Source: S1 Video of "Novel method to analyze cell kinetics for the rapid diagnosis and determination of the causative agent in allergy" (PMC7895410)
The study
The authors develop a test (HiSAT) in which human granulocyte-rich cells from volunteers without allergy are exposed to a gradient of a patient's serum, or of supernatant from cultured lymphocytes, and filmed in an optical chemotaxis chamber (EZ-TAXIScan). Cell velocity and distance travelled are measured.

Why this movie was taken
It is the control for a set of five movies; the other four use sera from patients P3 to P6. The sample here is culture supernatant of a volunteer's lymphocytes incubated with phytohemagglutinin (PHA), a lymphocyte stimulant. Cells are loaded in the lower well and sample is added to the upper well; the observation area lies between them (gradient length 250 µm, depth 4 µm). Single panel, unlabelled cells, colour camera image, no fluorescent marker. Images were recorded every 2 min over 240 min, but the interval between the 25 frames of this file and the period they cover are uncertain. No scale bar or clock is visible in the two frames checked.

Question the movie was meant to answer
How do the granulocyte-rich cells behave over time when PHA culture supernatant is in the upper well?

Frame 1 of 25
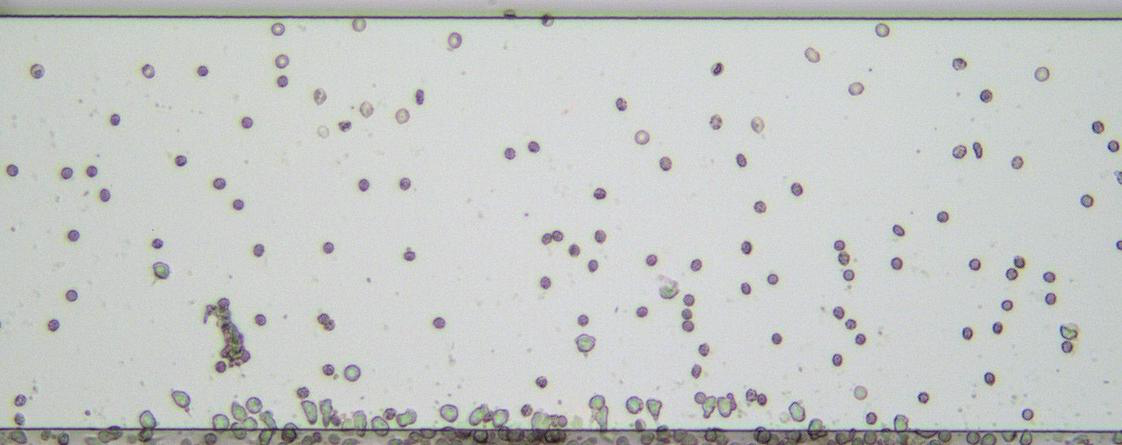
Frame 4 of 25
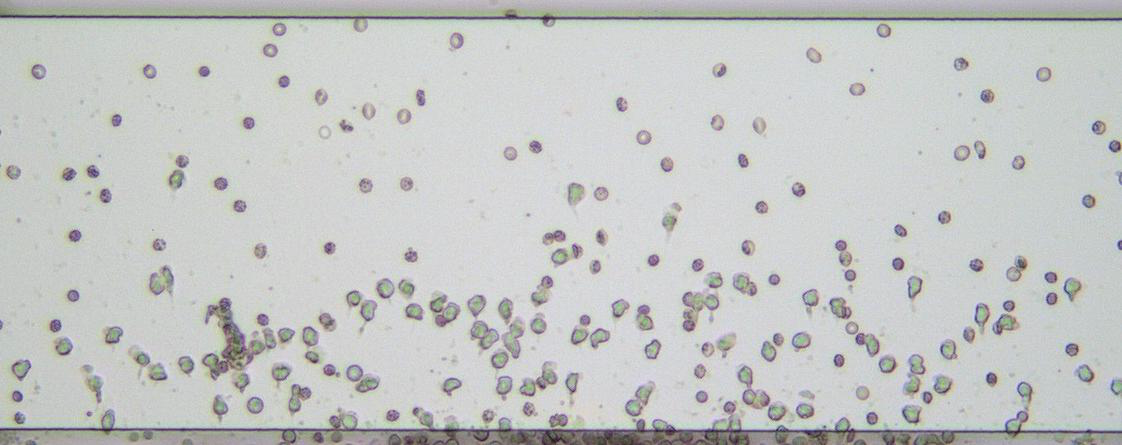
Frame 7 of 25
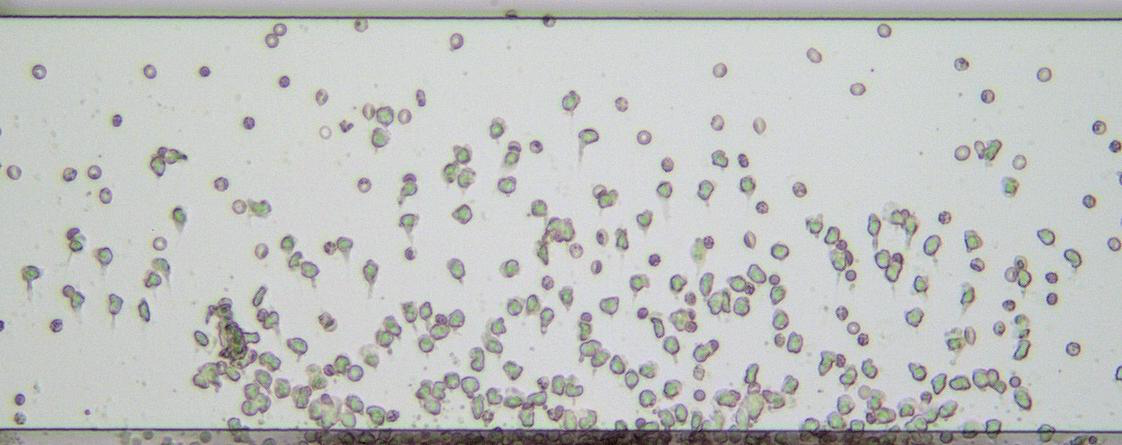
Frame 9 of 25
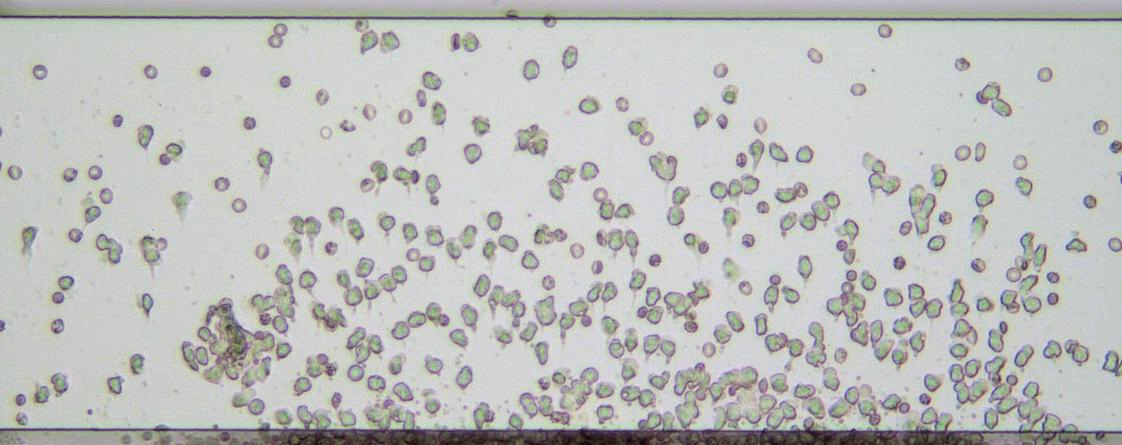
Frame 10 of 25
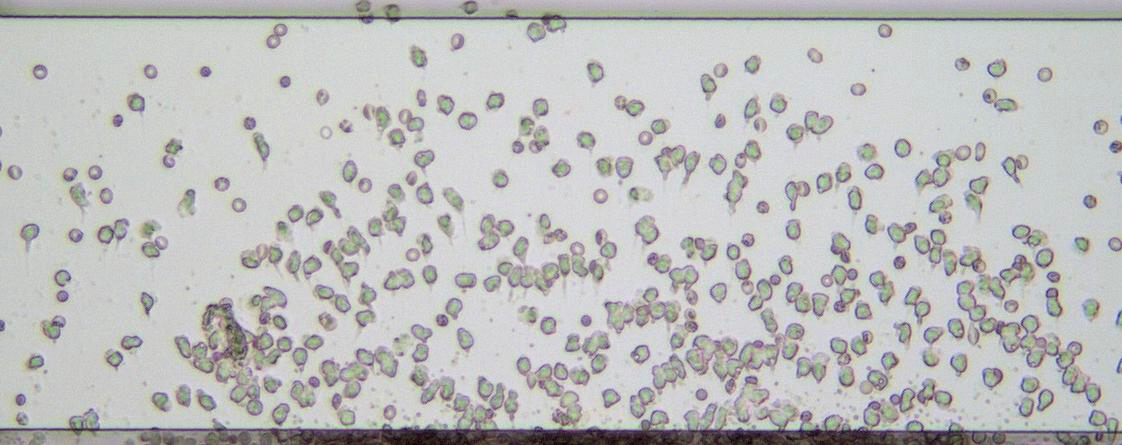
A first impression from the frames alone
Erythrocytes change from dark discs to pale rings in a source-first order and the change appears to stop near mid-gap. Seen: at frame 1 pale rings are concentrated on the upper-well side. In the central group, the red cell closest to the source pales first (about frames 3-6). The next ones toward the lower well become rings or slit-centred by about frames 4-7, and the next is only partly paler by frames 8-9. Two isolated red cells nearer the lower well are still dark at frame 25. Rings also form in the sparse flank, so crowding is not required. Established: red cells near glass become crenated or rounded, and albumin or plasma protein can restore the disc shape. Inference: the red cells may report how far the supernatant (protein, pH, osmolarity) has spread, and a front that stalls would fit a steady gradient with a threshold. If so, this is a label-free map of the gradient the granulocytes are reading. At least one red cell near the source stays dark throughout, so cell age or attachment also matters, and granulocyte contact is an alternative cause.

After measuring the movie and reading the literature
Red cells near the test fluid turn pale
In two of six movies of a cell-migration chamber, dark rounded red blood cells turned into pale discs mainly on the side where culture fluid enters, which suggests, but does not prove, that the spreading fluid changes their shape.

What fails first. The ordered wave claimed for the PHA movie is not supported: among 31 converting red cells, time does not track distance (rho 0.01); 17 hand-scored cells agree (rho -0.14); contact-adjusted tests are null. The stall near mid-gap could not be tested there, because granulocytes cover the lower field early. No movie opened has the decisive controls: tracer, plain medium, albumin only, or red cells alone.

What is seen. Red cells in the slit are either small, dark and often speckled, or larger pale rings. Rings are concentrated on the source side: 11/31 within 140 px against 1/52 beyond at frame 1, and 16/27 against 9/37 at frame 5. Much of the bias is therefore present from the start. Further cells pale later; the 140-210 px band goes from 0/15 to 5/10 by frame 9. Converting cells widen and retain about 78% of integrated absorbance, which fits crenated or rounded cells becoming discs better than lysis. Some pale with no granulocyte visible in the crop; others only after contact.

Other movies. S6, with few granulocytes, gives the stronger case: the 70-140 px band goes from 0/22 to 17/21 pale in one frame interval, the next from 0/20 to 5/17, and time rises with distance (63 cells, rho 0.57). Yet the nearest band lags at 6/12, pale cells at frame 1 were commoner far from the source (15/71 against 1/35), and one flawed contact mask gives a null (15 cells). S9 has a source-side excess at frame 1 but little progression before granulocytes. S10 shows red cells fading and disappearing source-first (rho 0.61), perhaps haemolysis. Two serum movies show no paling.

Interpretation. Upper-well fluid acting on red-cell shape, with large variation between cells, is the best reading (inference, about 65%). Which property of the fluid acts is untested. Plain protein is not favoured, since sera did nothing and the lower cells were loaded in culture medium, but donors and dilution were not matched, so the serum contrast is not a controlled comparison.

Novelty. The source paper never mentions red cells, and Figs 1, 3, 4 and 6 quantify migration only. Disc-to-crenated switching by medium chemistry is well known (abstract of PMC11545479, not opened). I opened no outside paper, so only the setting can be called possibly new: bystander red cells as a rough sign of sample spread.

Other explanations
1. Fixed differences between cells or their fit in the slit, with slow relaxation and no gradient. For: no order among S1 converters; resistant near cells. Against: S1 frame-1 bias (p=5e-5), S6 order. 15% as sole cause; near certain as a modifier.
2. Granulocyte contact or secretion. For: several S1 cells (208, 216, 227 px) become rings only after contact; S9 paling rises once granulocytes arrive. Against: S6 and the early S1 cells. 12% as sole cause; about 50% as a contributor in mid-gap and below.
3. Focus, colour or display artefact. Against: area grows while neighbours in the same frame stay dark; the white-balance jump comes later, at frame 11. 3%.
4. Other, 5%.
Within the best explanation: initial bulk flow on adding sample, rather than diffusion, may have set the zone before frame 1 (S1 and S9 are already biased at frame 1); 35%. Protein/albumin as the ingredient: about 15%, because 2 of 2 sera movies gave no conversion, but their dilution and red-cell donor are not known to match.

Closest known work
No paper other than the source (PMC7895410, opened) was opened, so novelty rests on search abstracts and textbook knowledge.
Nearest lead: PMC11545479 (not opened; abstract): pH away from 7.4 turns discocytes into echinocytes. Same: medium chemistry sets disc or crenated form. Differs, from the abstract: no spatial gradient or chemotaxis slit is mentioned.
PMC10813235 (not opened; abstract): stomatocyte-discocyte-echinocyte change and Piezo1.
PMC8906515 (not opened; abstract): sphero-echinocytes are small red cells formed in storage; like the small dark form here.
PMC9630475 (not opened; abstract): neutrophils in EZ-TAXIScan; red cells not mentioned in the abstract.
The glass effect and its reversal by plasma or albumin are established knowledge; searches gave no paper to cite. What may be new is only the setting: bystander red cells in a chemotaxis slit.

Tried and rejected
Ordered wave in S1: null in three tests. Stall in S1: not testable. Two automatic granulocyte masks: the first also picks up red-cell rims; the second finds only 28 cores at frame 1 in S1 and falsely flags 28 red cells in S6; so contact was also judged by eye, unblinded. Protein front: not favoured (sera inert). Lysis as the cause of paling in S1: not favoured, integrated OD 0.78 of start; S6 0.75. Lysis in S10: faded discs suggest it, but detachment by flow was not excluded; ABO or complement mismatch would be a guess. The 10 min frame interval (25 frames over 240 min) is inferred.

